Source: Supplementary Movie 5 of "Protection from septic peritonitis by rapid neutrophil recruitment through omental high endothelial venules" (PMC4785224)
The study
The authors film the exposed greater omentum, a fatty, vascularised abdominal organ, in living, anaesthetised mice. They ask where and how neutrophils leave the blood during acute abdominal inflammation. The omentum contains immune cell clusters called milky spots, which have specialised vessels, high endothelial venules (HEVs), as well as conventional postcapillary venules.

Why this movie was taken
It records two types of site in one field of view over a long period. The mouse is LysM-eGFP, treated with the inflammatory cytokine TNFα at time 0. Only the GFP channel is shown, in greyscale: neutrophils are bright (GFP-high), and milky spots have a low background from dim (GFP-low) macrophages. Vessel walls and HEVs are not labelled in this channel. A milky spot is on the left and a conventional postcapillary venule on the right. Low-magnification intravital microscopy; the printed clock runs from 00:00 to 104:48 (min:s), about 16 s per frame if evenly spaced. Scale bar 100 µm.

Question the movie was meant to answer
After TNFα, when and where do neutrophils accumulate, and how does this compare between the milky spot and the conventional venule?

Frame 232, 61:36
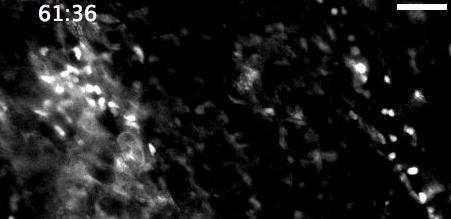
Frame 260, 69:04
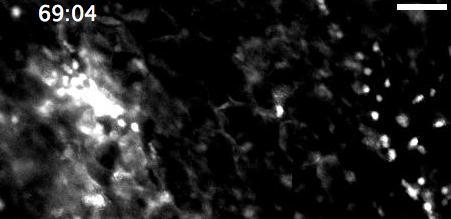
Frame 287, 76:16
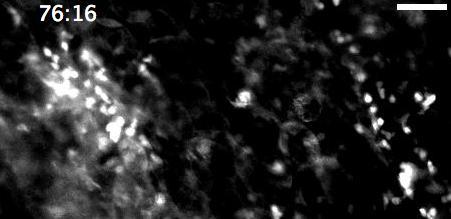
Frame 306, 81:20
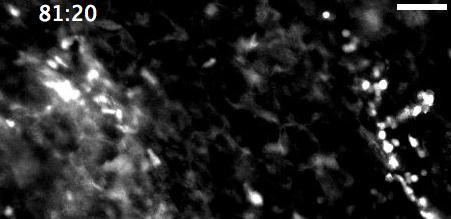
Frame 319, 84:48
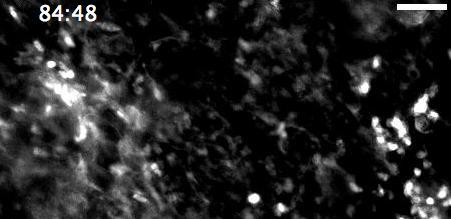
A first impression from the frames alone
The dense neutrophil band forms and opens within minutes, like a temporary plug in a vessel. Frames: at 62:40 only loosely spaced cells line the flank. By 65:52 they form a chain, by 68:48-69:04 a saturated band about 130 µm long, and by 71:44-74:40 mostly separate cells again on the same course. Inference: chemotactic gathering could do this, but filling and reopening of one narrow or slow-flowing segment would explain the elongated shape, the fixed course and the fast dissolution without much crawling. Established: neutrophils that adhere to each other and to endothelium can slow or block microvessel flow. If so, part of the milky spot 'accumulation' would be intravascular holding rather than exit. Blur and a focus change could exaggerate the merging.

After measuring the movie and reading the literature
White blood cells briefly crowd one omental vessel
In one vessel of one movie, white blood cells packed together about 65 to 75 minutes after an inflammatory signal, loosened, packed again and then thinned out over minutes; no sudden large-scale flush was seen, but blood flow was never measured, so a partial blockage is untested.

No flow or vessel-wall signal exists in this movie, so whether a vessel was blocked cannot be tested. What can be tested is whether cells gathered, and how they dispersed. This concerns one vessel in one movie.

When TNFα inflames the omentum, neutrophils leave the blood early through high endothelial venules (HEVs) in milky spots. The first reader saw a dense band form and open between 65 and 75 min and proposed a temporary plug.

The band is real, but the sequence differs. Bright area in a fixed mask rises four-fold, from 0.14 at frame 240 to 0.60 at frame 261, loosens to 0.41 near 70:30, packs again to 0.62 near 72:10, and falls to 0.35 by frame 279. The 71:44 frame, read as separate cells, is near the second packing. Focus and drift do not explain this, although saturation and glare make it look more solid, and the scale is uncertain.

The vascular half of the interpretation gains support. The authors' outline of the HEV follows this course. In Movie 1, a neutrophil column in a tracer-filled vessel grows and loosens within tens of seconds, also after correcting for overall dimming. Packing inside a lumen can therefore reverse in this preparation, at least once.

The plug half does not. Cell-sized spots mostly persist across frames during both loosenings (0.77 and 0.71, chance 0.16-0.24), and a simulated flush of 80% of cells would have stood out. Turnover in the second opening (56 of 175 spots) equals that in the second packing (26 of 75). Against my reading, it is twice that of the quiet period (28 of 179), with three frames losing half or more of the spots; repeated smaller flushes remain possible. Crawling speed cannot be used as proof, because shuffled frames give similar speeds.

Reversible crowding in and around an HEV is the best reading (about 60%), ahead of a perivascular cluster (20%) and a flow-stopping plug (15%).

The paper shows this recording only at 0, 53 and 99 min and draws a smoothly rising HEV curve; my traces fall by about half between 72 and 84 min, which the curve does not show. Another of its recordings already shows neutrophils outlining HEVs at 5 min and scattered by 21 min. What is left as new is the repacking within minutes, in one vessel: modest interest, and in need of plasma dye, vessel label and depth.

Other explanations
1. Temporary plug that slows or stops flow, then reopens: about 15%.
- For: vessel-shaped, fixed course, packs twice; moderate flushes not excluded. In Movie 1 a neutrophil column in a tracer-filled milky-spot vessel grows and loosens within tens of seconds; normalised to the rest of the frame it is 1.49-fold at frame 5, 0.98 at frame 8, 1.34 at frame 9.
- Against: no large flush. In Movie 1 red-tracer area stays about 4,000 px during the column; presence of tracer is not proof of flow.

2. Perivascular or extravascular cluster: about 20%.
- For: packed width 25-40 px exceeds the drawn vessel; the later mass spills outside it.
- Against: elongated along the vessel; mean across-axis velocity only -0.5 to 2.5 µm/min, though that uses the weak tracks.

3. Glare, saturation or focus as the sole cause: about 5%. Against: flat focus measures and a four-fold rise in bright area. It contributes.

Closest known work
NEAREST: PMC4785224 (source, opened in full): same recording, same vessel type, rolling/crawling/arrest in HEVs, and vessel-shaped gathering then scatter (Supp Fig 1c). Left as new: only the minutes-scale loosening and repacking of one HEV at 65-75 min.
- PMC11196655 (opened, passages): 'massive stream of exiting neutrophils' at omental HEVs; no transient packing in the passages read.
- PMC7156918 (opened, passages): CXCL1/PAD4-dependent neutrophil aggregates at omental clusters, 6-24 h after zymosan; hours-long, not vessel-shaped.
- PMC9715433 (opened, passages): T/B-cell crawling in the perivascular channel and hot spots of lymph-node HEVs; other cells and organ.
- PMC8089477 (opened, passages): neutrophil clusters in lung microvessels after E. coli.
- PMC6828708 (opened, passages): adherent neutrophils shape local flow; about thrombosis.
- PMC7372224 (opened, passages): swarming at wounds.
- PMC11710454 (abstract only): neutrophils stall about 2% of cortical capillaries in Alzheimer-model mice.

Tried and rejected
- Drift, splice or refocus as cause: rejected.
- Large synchronous flush: not found; the simulated 80% flush would have been visible, 30-50% would not. Lag correlation falls to 0.4-0.7 in the faster-changing PCV, mostly 0.7-0.9 in the band, with 0.62-0.65 at frames 243-244.
- Crawling speed as proof: withdrawn, because shuffled tracks give similar speeds.
- Bleaching of Movie 1 as sole cause of its column's loss: rejected for the 1.49 > 0.98 > 1.34 swing; the later fall is partly general dimming.
- s4 segment fluctuations (2.9-15-fold): not used, single cells and projection can give them.
- Literature searches found no report of this event.

